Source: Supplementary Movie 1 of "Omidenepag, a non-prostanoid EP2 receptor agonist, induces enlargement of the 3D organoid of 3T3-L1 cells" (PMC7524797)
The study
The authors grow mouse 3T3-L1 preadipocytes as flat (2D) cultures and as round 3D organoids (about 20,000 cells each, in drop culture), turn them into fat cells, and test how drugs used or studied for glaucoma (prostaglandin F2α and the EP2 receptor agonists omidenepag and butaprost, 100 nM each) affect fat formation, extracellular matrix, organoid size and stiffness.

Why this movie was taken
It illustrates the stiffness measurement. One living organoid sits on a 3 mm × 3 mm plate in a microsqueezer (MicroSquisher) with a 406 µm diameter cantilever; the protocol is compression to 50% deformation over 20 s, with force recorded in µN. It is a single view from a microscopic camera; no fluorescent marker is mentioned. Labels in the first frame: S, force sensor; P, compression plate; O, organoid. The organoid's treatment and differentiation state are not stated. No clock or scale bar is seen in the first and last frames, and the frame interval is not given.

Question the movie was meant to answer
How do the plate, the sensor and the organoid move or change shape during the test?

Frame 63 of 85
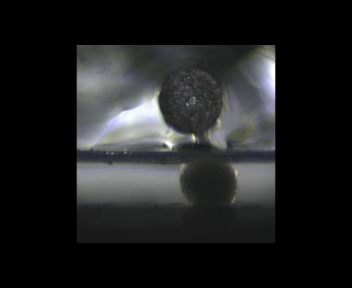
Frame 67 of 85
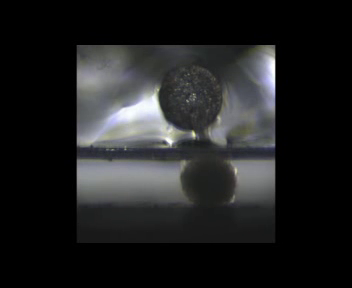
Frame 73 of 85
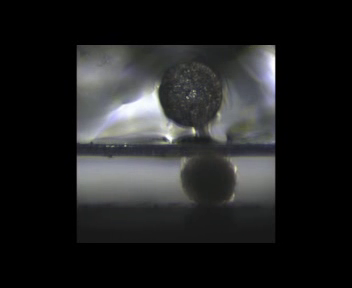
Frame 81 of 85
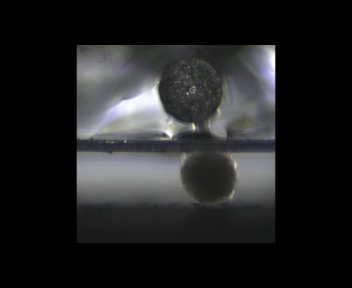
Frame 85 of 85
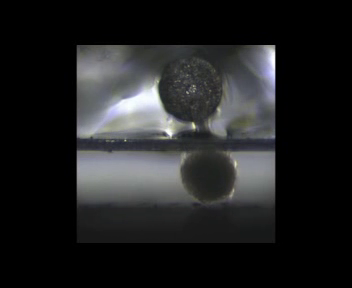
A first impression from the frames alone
The organoid sticks to the plate and is lifted off the support, so the end of the test pulls on the tissue. Seen: late in unloading, the flank and marginal bright spots rise nearly as far as the plate. The lower pole rounds into view and a strip of light opens beneath it, while the upper pole stays flattened against the plate. Inference: adhesion by matrix, cell surfaces or a fluid film carries the tissue up, so the plate-support gap stops measuring tissue height and force may go slightly negative. The background describes compression only. If drugs change matrix, they could also change stickiness, a second readout beside stiffness.

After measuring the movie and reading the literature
Fat-cell ball rises with plate after squeeze
In the one organoid filmed, the ball of mouse fat-lineage cells rises with the pressing plate at the end of the squeeze test and a light gap opens beneath it, most likely because it sticks to the plate, although force and the cause of sticking were not measured.

One organoid was filmed through one squeeze, so everything here is 1 of 1. The tests that would settle sticking (retraction force, full pull-off, a non-stick plate, other treatments) are not in the movie and could not be run.

The motion itself is real. Early in unloading the organoid behaves like an elastic ball on a fixed base: upper spots follow about half of the plate's travel, low ones about a fifth. Between frames 73 and 77 this breaks. In a wider test, 10 of 12 windows around the margin moved at 0.79-0.98 of plate travel in frames 77-83, with or without background correction; the same 12 windows in loading at similar plate heights gave 0.07-0.53. Two of the ten contain plate edge and do not discriminate, leaving eight informative. The strip beneath brightens from about 34 to 60 grey levels with unchanged background, and the lowest point rises 2.1 px for 3.1 px of plate travel, roughly 13-20 µm of lift under an assumed scale.

Some measurements go against perfectly rigid lift. The two lowest windows reached only 0.54-0.65, the median pole row rose only 1 px, some light lay under the right side from the start, and specks or strands remain below. Late recoil, a tether or bias from the static support edge may explain these. Clear separation begins nearer frame 77 than 73.

The likeliest cause is ordinary sticking to the plate. Buoyancy is not excluded by motion; the organoid's low starting position argues against it, in heavily compressed frames. Matrix, cell surface and fluid film cannot be separated. The claim that tissue is pulled is untested: maximum width is steady, the ball's own weight is far below the compressive force implied by Fig. 7 (inference), and sensor and plate move together, so no force can be read. The plate gap does overstate tissue height late in unloading, but the paper's stiffness concerns compression.

The source paper describes and plots compression only. Stickiness of cell aggregates to plates is a known nuisance, which tensiometer users treat surfaces to reduce (PMC3563668); pull-off tests measure it in cornea (PMC9405176). What is left as new is one visible example in a 3T3-L1 organoid. A link to drugs or matrix is speculation. The finding is real, minor and of a known kind.

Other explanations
(1) Fixed-base recoil only. Predicts near-base slopes near 0 to 0.2, as in frames 61-67. Against: the lower flank windows rise to 0.79-0.88 (45, 135 and 150 degrees), up from 0.13-0.55, while maximum width has stopped changing. For: the two lowest windows reach only 0.54-0.65, so some late recoil may be mixed in. Likelihood as the whole story 0.07.
(2) Buoyancy: a lipid-rich organoid floats up under the plate without sticking. Not excluded by motion alone; treatment and fat content unknown. Against: it sits on or near the support at the start, with a thin light line under the plate at frames 6-9 (compressed frames), and near-top width stays wide while unloaded. Likelihood 0.1.
(3) Fluid or capillary bridge to the plate: a form of sticking, inseparable here; about 0.4 within the sticking explanation.
(4) Camera, support or compression artefact: static control 0.0, background unchanged, effect progressive over at least 4 distinct images, unchanged by background division. Likelihood 0.02.
(5) Roll mimicking lift: left and right windows rise together in frames 77-83. A small rotation over the whole cycle remains possible.

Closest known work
Nearest: PMC3563668 (opened), parallel-plate cantilever tensiometry of F9 cell aggregates, with plate surfaces treated 'to ensure a minimal aggregate adhesiveness'. Same: living aggregate squeezed between plates, sticking recognised. Differs: other cells; sticking prevented, not shown. Left as new: only that one 3T3-L1 organoid visibly rises with an apparently ordinary microsqueezer plate on unloading.
PMC9405176 (opened): corneal pull-off test with a rigid punch, adhesion defined by force after unloading to zero. Same physics; different tissue, and force recorded.
PMC7943807 and PMC8076191 (passages opened): same microsqueezer method in related organoids; stiffness only in the passages returned.
Searches in checks returned no report of such lift-off.

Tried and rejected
Force from the S-to-P distance: the two move together (difference 0.0-0.36 px from frame 13 on), so no force can be read. Looking for a jerk in plate motion at release: steps of about 1 px per distinct image, none seen. A dark-interior template was unreliable (fixed-template correlation down to 0.53). The first width estimator failed on some frames and was replaced. Median pole row gave a smaller rise (1.0 px) than the lowest column (2.1 px); both are reported. Spot heights at frame 1 minus frame 85 gave mixed offsets (0.4 to 4.8 px) with compression, accumulated tracking drift and possible rotation, so no permanent-set claim is made.

